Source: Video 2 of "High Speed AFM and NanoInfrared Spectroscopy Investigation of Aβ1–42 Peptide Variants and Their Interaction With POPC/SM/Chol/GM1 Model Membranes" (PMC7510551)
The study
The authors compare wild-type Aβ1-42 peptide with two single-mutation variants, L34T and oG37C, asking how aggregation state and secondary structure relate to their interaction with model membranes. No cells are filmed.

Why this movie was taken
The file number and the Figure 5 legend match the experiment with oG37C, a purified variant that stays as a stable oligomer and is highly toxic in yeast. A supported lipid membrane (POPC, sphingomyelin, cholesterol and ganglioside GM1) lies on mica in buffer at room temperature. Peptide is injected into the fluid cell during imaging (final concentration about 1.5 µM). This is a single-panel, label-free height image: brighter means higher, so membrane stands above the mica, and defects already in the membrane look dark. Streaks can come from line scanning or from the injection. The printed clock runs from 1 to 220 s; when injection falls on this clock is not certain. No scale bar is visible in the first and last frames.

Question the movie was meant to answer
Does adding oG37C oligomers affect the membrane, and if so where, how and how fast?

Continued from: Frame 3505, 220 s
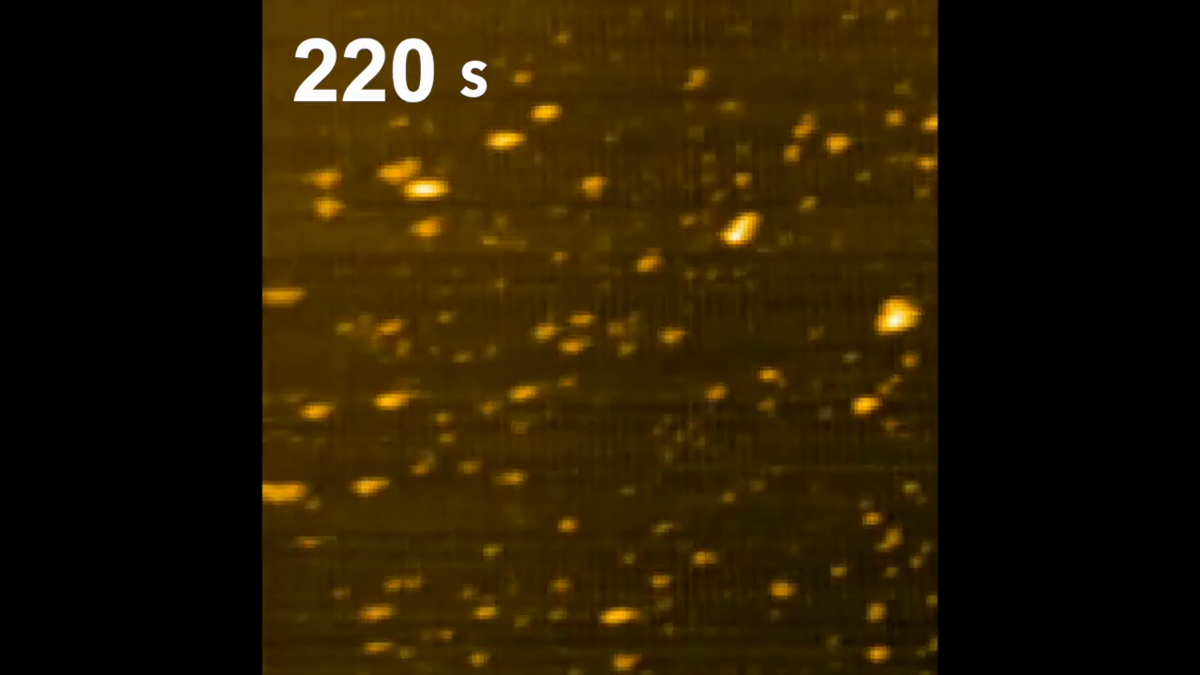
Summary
A lipid bilayer lies on mica, held by adhesion to the support and by lipids hiding their tails from water. Its weak points are exposed rims, where lipid packing is strained. From 1 to 26 s the main holes kept their outlines, even after a jolt at 24 s; only loose material inside the holes cleared. The record was then lost until about 49 s, probably around injection, and the same patch came back, shifted by about a quarter of the field.

The matching holes and dips still had nearly their old outlines at 49-53 s, and membrane covered about 93% of the field. Existing openings then widened, slowly at first, and merged: coverage was 90% at 65 s, half at 92 s, 35% at 99 s, a quarter at 114 s, 15% at 143 s and about 2% at 171 s. Remaining pieces rounded and one notch healed between 138 and 161 s, so their lipid stayed fluid and under line tension while rims lost material. No bilayer re-formed by 220 s. oG37C oligomers probably loosened rim lipid, with the scanning tip helping to tear it away.

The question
Largely answered for effect, place and speed. The membrane is destroyed in this field after the probable injection. Where: at rims of openings that were already present before it, which widen and merge, with small existing dips taken in on the way and no clear new holes in intact membrane. How fast: a lag of some 15 s after the surface is readable again, then most of the sheet in about 35 s (65-99 s) and nearly all by 171 s. Because the same patch held its main rims under the same tip from 1 to 26 s, scanning alone is unlikely to explain the loss. How is inferred: rim erosion fits lipid removal at edges better than uniform pore formation, but height imaging cannot identify peptide. In another movie of the study, captioned as injection of L34T, similar saturated bands mark the injection, and a membrane edge persists over about 3000 s of imaging. Attribution to oG37C is therefore likely but not proven here: the injection is not marked, the disturbance could have delayed effects, the tip can tear loosened lipid, and there is no peptide-free injection on this patch.

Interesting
First, one patch is seen before and after the gap, and what changed during it was loose material: a shelf, a partly filled hole and a tall particle were lost while the main rims stayed. Early peptide action, flow or the tip could do this. Confidence that it is the same patch is high; a mock injection of buffer over marked holes would show what the flow alone removes.

Second, the dip near the column's left rim was opened by a notch at 138 s and had healed by the next scan. A tip-made notch closed by line tension is the likeliest reading. Confidence in the healing is good, in its cause moderate; pausing the scan between images would tell.

Third, particles remain where membrane was lost, including at the sites of the last islands after 180 s, and most stay attached to 220 s. They could be peptide-lipid complexes, lipid remnants, or material already under the sheet. I am confident they persist but not what they are; labelled oG37C and lipid, or nano-infrared spectra of single particles, could decide.

Fourth, islands endured unevenly: the teardrop barely shrank from 101 to 148 s, then collapsed within about five seconds. Local composition, adhesion, peptide supply or tip force could set this. The unevenness is clear, its cause a guess; label ordered lipid and GM1, and vary scan force.

